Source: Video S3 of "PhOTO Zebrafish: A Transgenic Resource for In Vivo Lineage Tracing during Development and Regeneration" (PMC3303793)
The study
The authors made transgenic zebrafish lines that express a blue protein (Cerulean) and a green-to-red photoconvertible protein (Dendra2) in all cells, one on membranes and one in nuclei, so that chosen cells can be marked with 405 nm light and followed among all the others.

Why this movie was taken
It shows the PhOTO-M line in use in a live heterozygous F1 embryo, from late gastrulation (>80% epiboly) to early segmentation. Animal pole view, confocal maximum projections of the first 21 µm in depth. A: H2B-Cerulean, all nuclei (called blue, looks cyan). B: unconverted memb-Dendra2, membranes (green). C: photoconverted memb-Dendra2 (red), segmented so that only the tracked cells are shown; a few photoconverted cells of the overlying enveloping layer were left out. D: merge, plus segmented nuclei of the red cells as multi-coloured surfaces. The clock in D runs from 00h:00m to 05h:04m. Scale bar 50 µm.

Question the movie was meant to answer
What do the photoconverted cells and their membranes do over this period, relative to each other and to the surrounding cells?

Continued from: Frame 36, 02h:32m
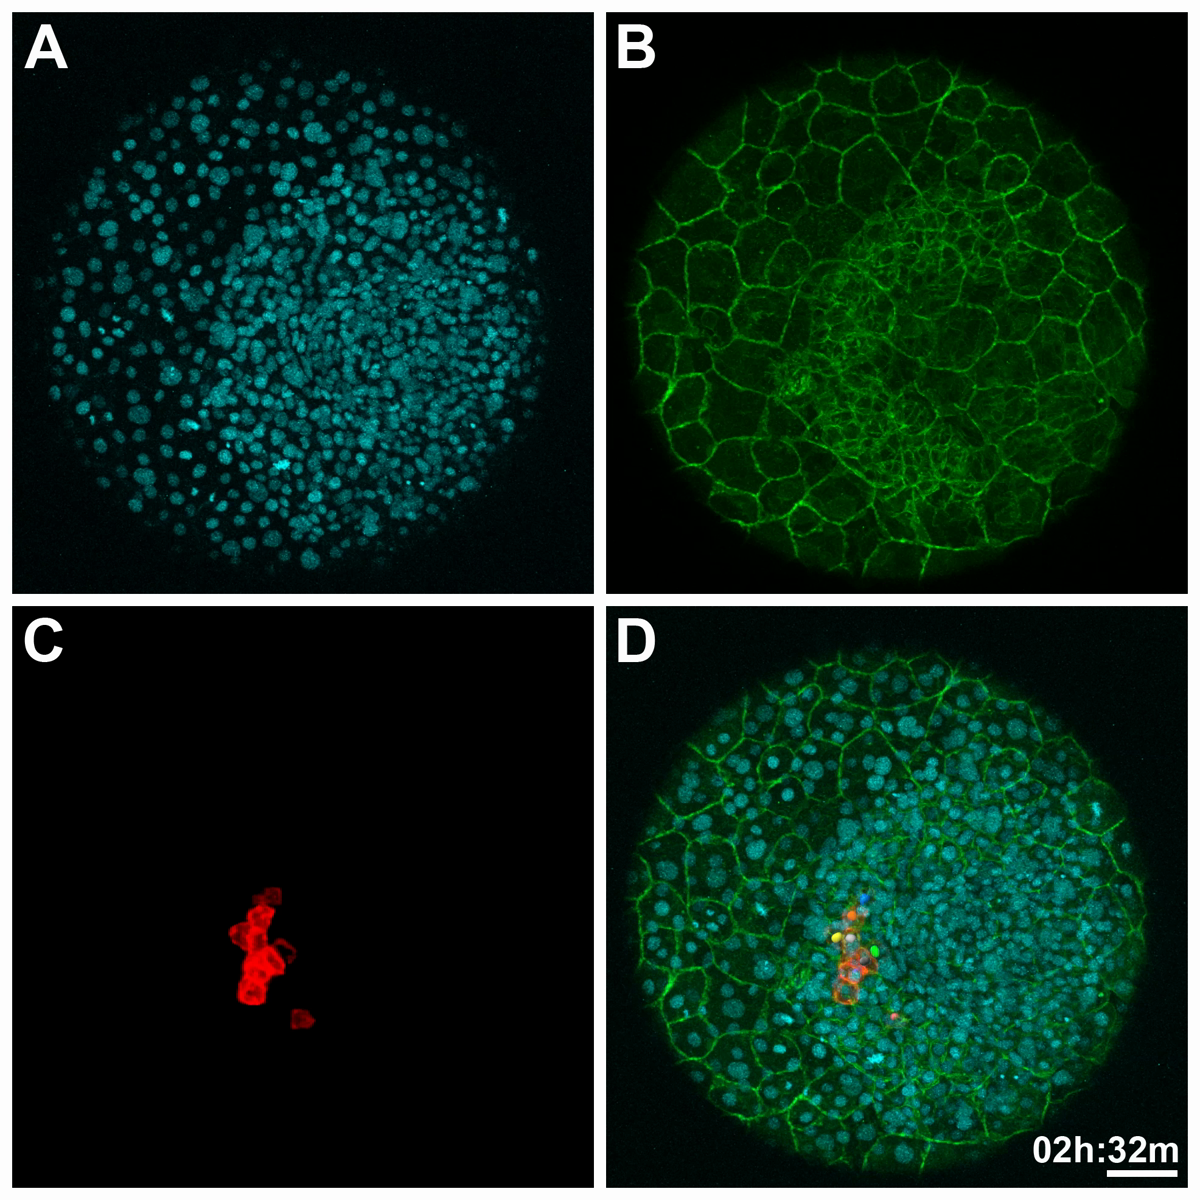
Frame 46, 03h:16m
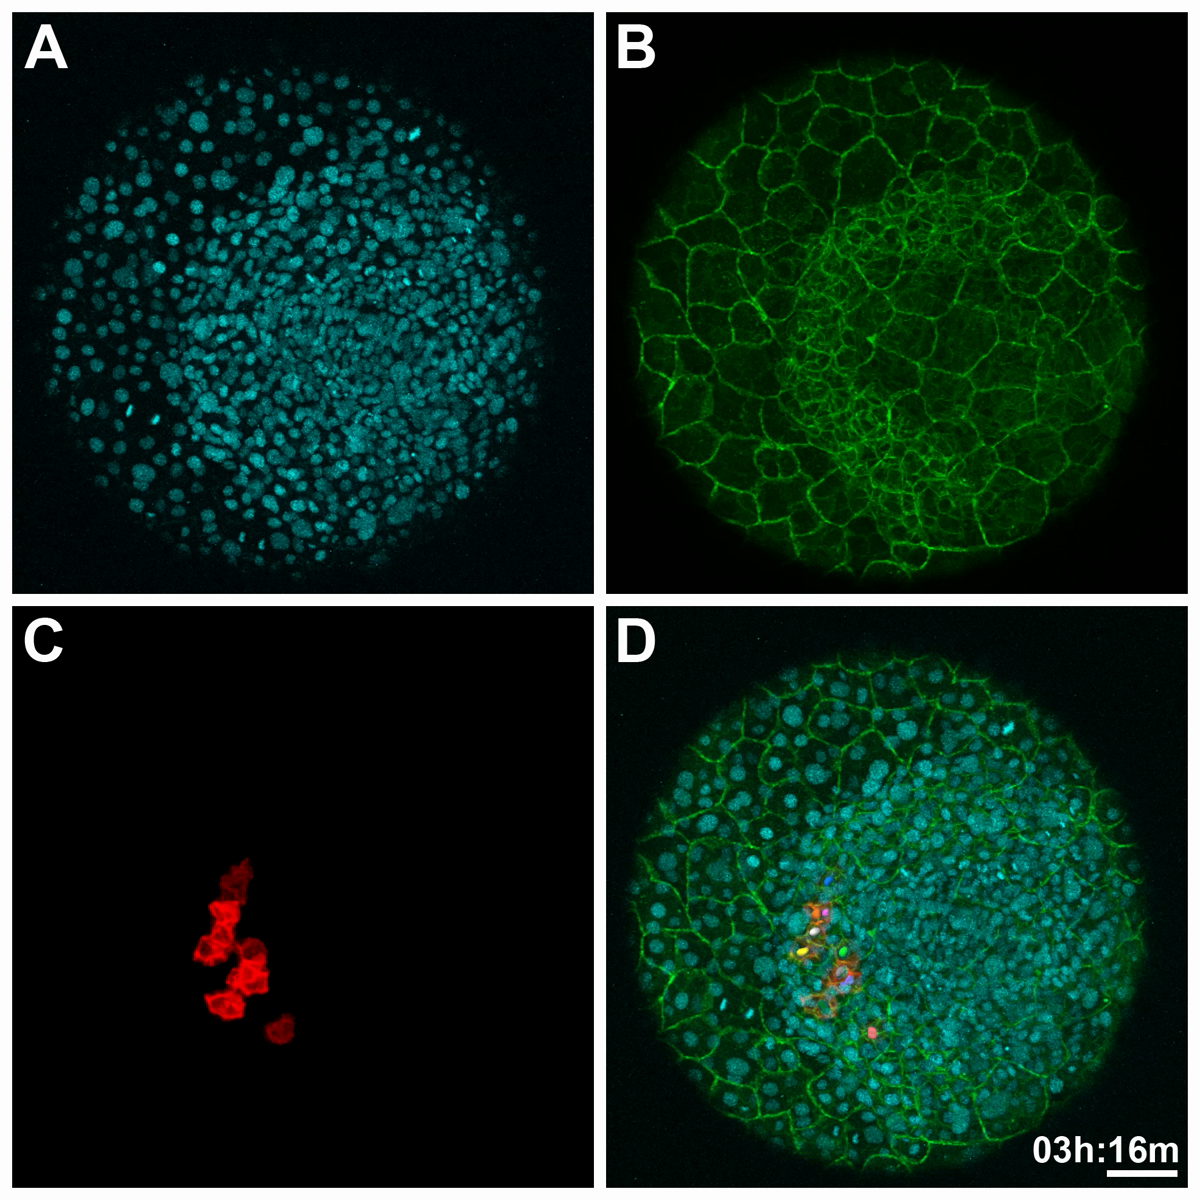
The tracked deep cells have gone from loosening to pulling apart into lobes that still touch, while the sheet carries them on at about 0.4 µm/min (roughly 20 µm in 44 min). The front of the crowd moved about as far, so they now keep pace with it. At 02h:54m the narrow file had first broadened, to about 45 µm across the front, with pointed corners and sharper polygonal outlines. By 03h:16m it spans about 110–120 µm along the front, with deep notches between a forward chain, a rear cluster and a cell at one end. Unlabelled neighbours have probably wedged in between. The pointed corners suggest cells pulling on neighbours or extending short protrusions.

In the forward chain, a second segmented nucleus has appeared a few µm from one tracked nucleus, within the same bright outline. They are probably sisters of a division in the last 22 min, though no mitotic figure was caught and a cell newly resolved there would look the same.

The cell that left earlier travels with the others, so it has changed neighbours but stayed in the sheet. Along the advancing front, memb-Dendra2 now outlines distinct small polygons, probably cells spreading and ordering beneath the enveloping layer, though imaged depth may contribute. A pair of compact bright H2B-Cerulean bodies ahead of the patch suggests an untracked cell separating its chromosomes.

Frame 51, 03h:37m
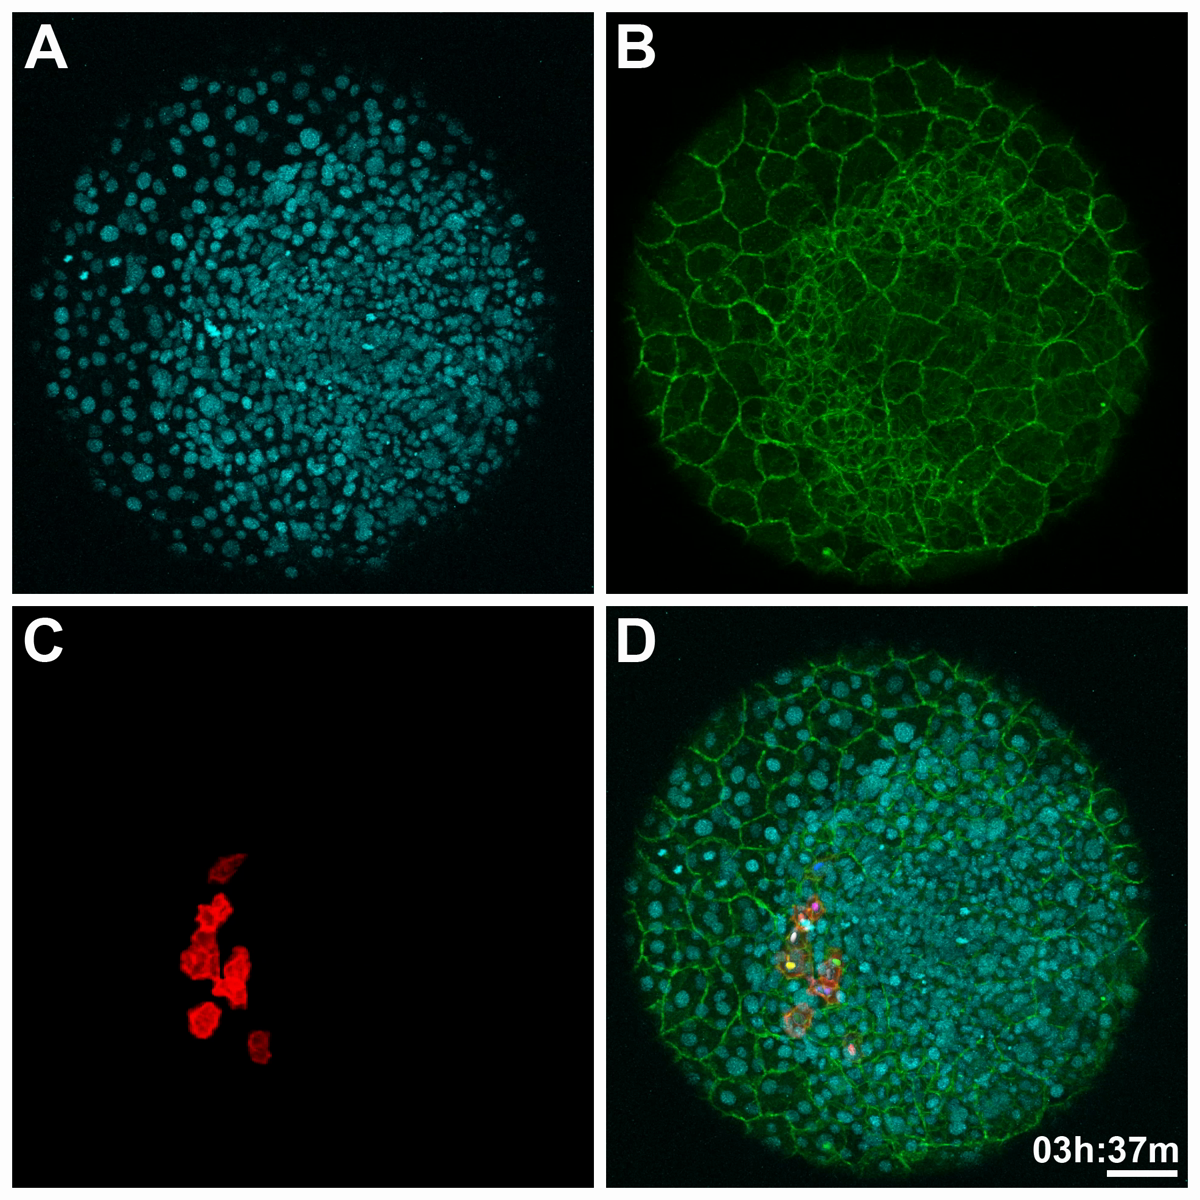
The tracked deep cells are being drawn apart along the front while the sheet carries them all forward, still at about 0.5 µm/min (roughly 10–12 µm in 21 min). Their full spread, including the cell that left earlier, grew from about 130 to 150 µm as the two ends slid in opposite directions along the border. The dim cell at one end has now separated and tapered to a spindle, perhaps stretched as it moves past unlabelled neighbours or as part of it sinks deeper. A bright cell at the other end also stands alone. In between, the forward chain and rear cluster have drawn closer, so contacts can form as well as break. This fits spreading along the presumed plate border by neighbour exchange, not random scatter.

Compact, bright H2B-Cerulean bodies now lie at the forward chain, so a tracked cell may be dividing, though an overlapping neighbour could explain them. A separate pair on the sparse side suggests an untracked division.

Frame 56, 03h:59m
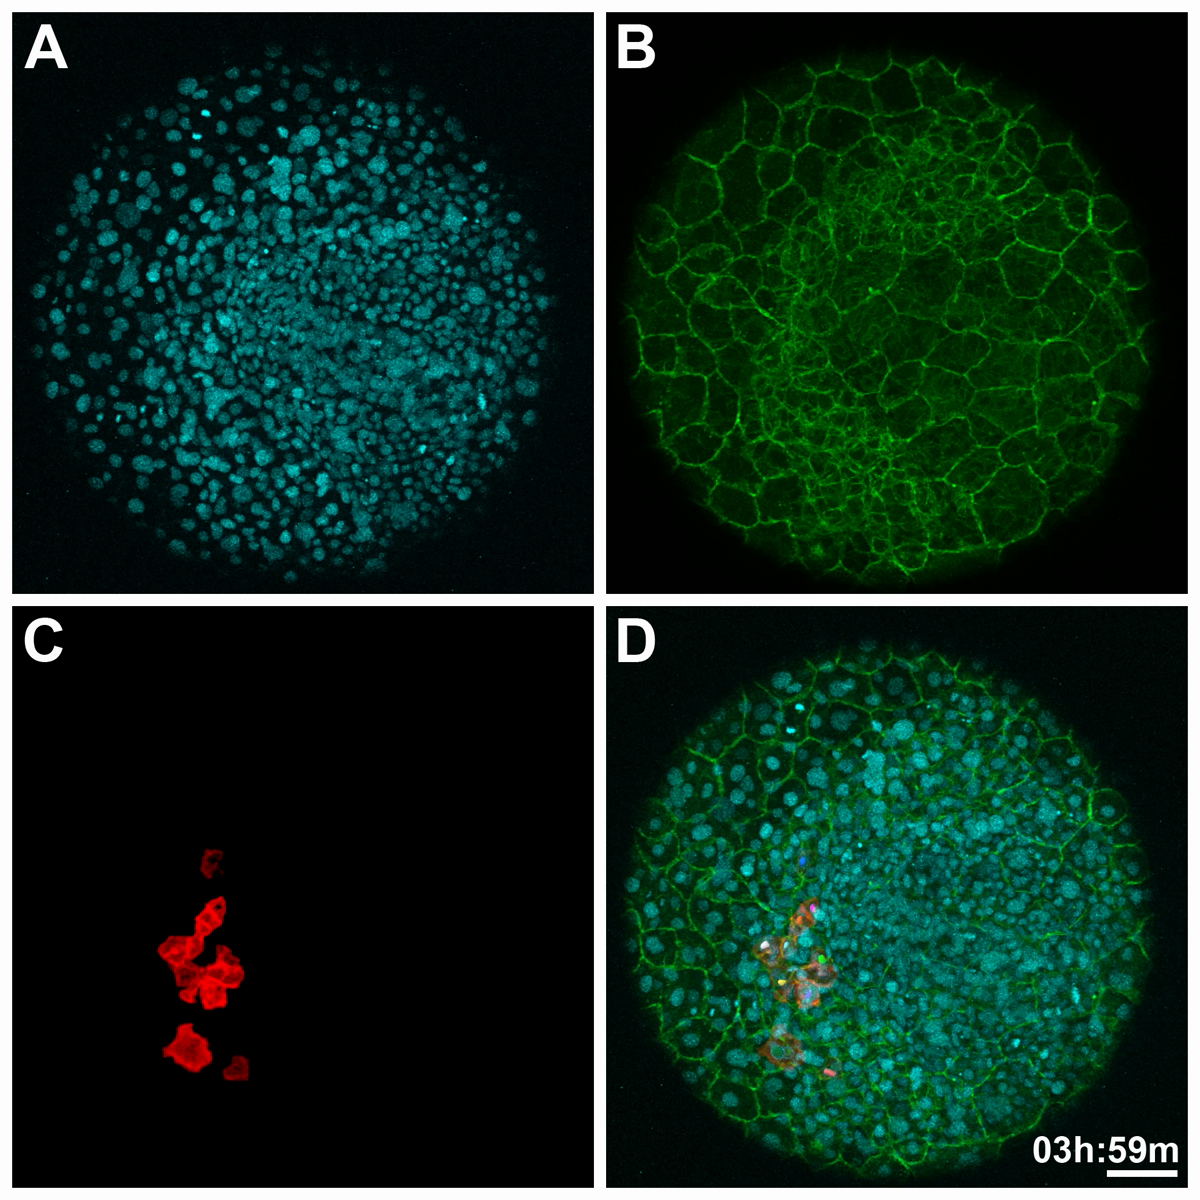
The tracked cells are still advancing with the sheet, but one end of the group is sliding along the front faster than the rest. The central cells advanced about 10 µm in 22 min (roughly 0.5 µm/min), while the lone bright cell and the dim cell that left first each travelled nearly 25 µm, largely along the border, stretching the group to about 170 µm. These two also drew closer together. In between, the forward chain and rear cluster have joined into an open mesh whose gaps probably hold unlabelled cells, so contacts are remade as well as lost.

The lone cell's outline has widened from about 26 to 33 µm and grown angular corners, so it is probably flattening and pulling on its neighbours, as surface ectoderm might. Nuclei now blur the crowd's front, suggesting that cells there are spreading onto the sparse side.

The compact chromatin at the forward chain is gone, consistent with a finished division. An additional segmented nucleus now lies in the chain, about 15 µm from the leading one, but two bright nuclei just outside the tracked outlines could equally be the daughters, so the dividing cell's identity stays open.

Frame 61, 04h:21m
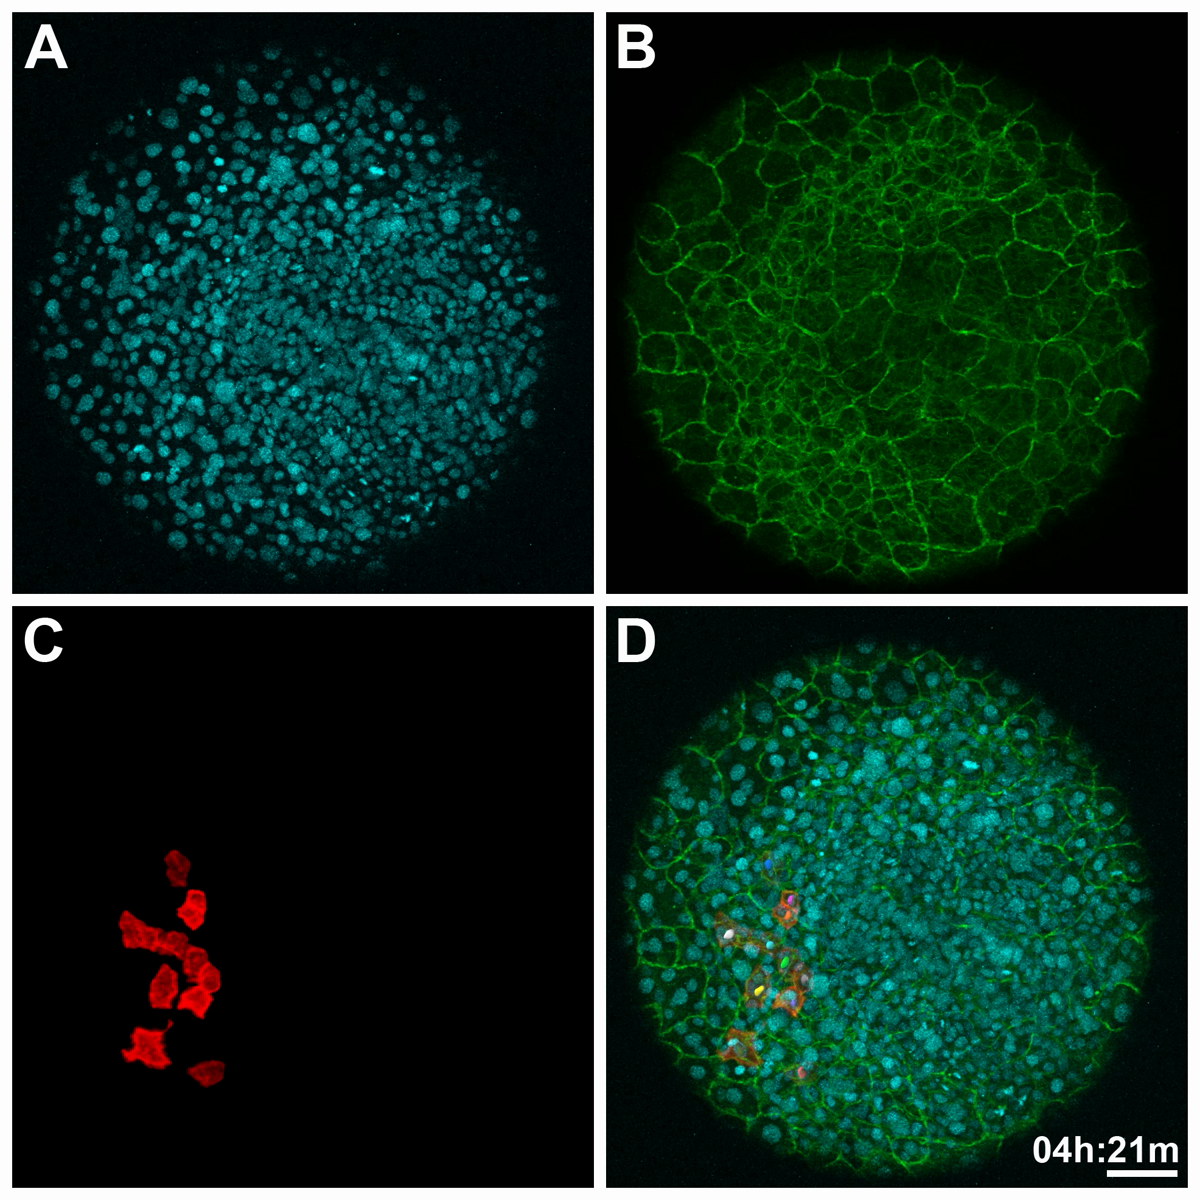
The tracked cells are now spreading mainly in the direction of travel, at very unequal rates. The forward chain's tip and the lone bright cell each advanced nearly 30 µm in 22 min (roughly 1.3 µm/min), and one cell that had been in the rear cluster kept up with them, against about 13 µm for the rest of that cluster. Spread along the border stayed near 170 µm, so the along-front stretching has paused.

The open mesh has pulled out into a chain running from the front back to the rear cluster, while a bright pair of cells at one end, with two segmented nuclei close together, and a single bright cell near the middle have detached. Unlabelled neighbours probably fill these gaps. The lone cell has become star-shaped, with concave sides and drawn-out corners, suggesting tension on its contacts or short protrusions; a small labelled fragment beside it may be a process tip.

H2B-Cerulean nuclei and fine memb-Dendra2 outlines extend farther onto the sparse side, consistent with front cells spreading beneath the enveloping layer, though changing depth or tilt could contribute. No division in a tracked cell can be established.

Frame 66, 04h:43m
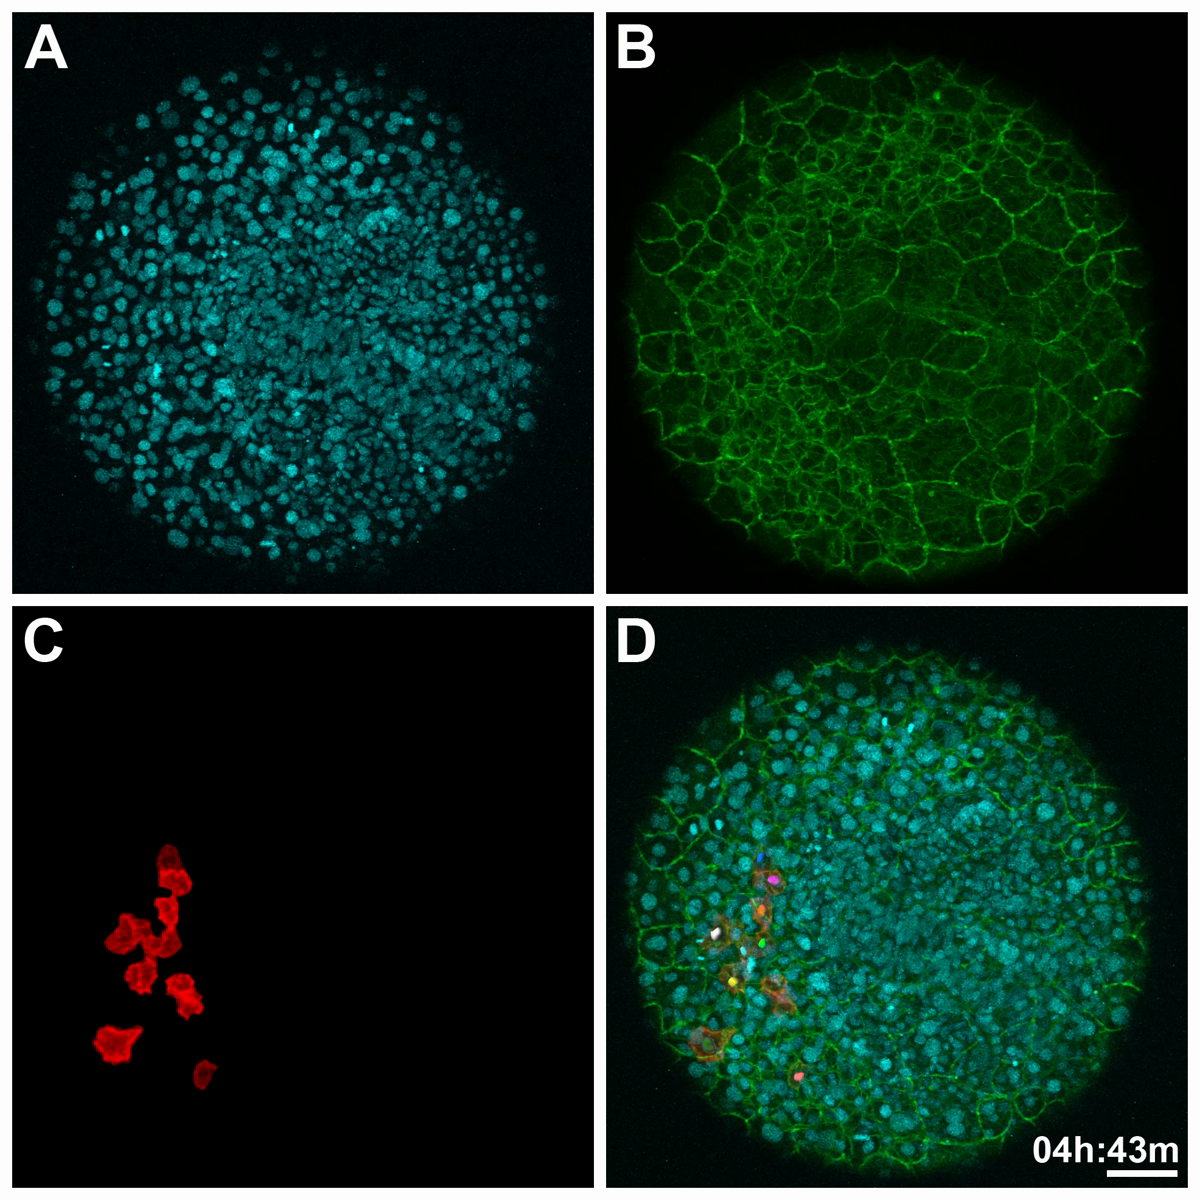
The tracked cells keep moving onto the sparse side, but at increasingly different rates, so the group is reshuffling rather than advancing as a unit. The lone bright cell is fastest, covering about 24 µm in 22 min (roughly 1.1 µm/min). The forward chain's tip has slowed to about 0.5 µm/min, and the dim cell that left first barely moved. Those two solitary cells, which had drawn together, are now parting, about 70 µm apart against 45 µm.

Contacts again form as well as break. The detached bright pair has split: each cell travelled about 20 µm, one obliquely along the border to touch the dim cell at that end, the other forward to join the central chain, and their nuclei moved from about 11 to 24 µm apart. Two rear cells have separated from the chain as a pair.

The lone cell has gone from star-shaped to a broad, scalloped front with a tapering tail, so it is probably crawling and pulling its rear free, though tugging neighbours could shape it similarly.

Compact H2B-Cerulean bodies are now scattered across the sparse side, suggesting untracked divisions there. One lies beside a tracked cell, but its owner is uncertain.

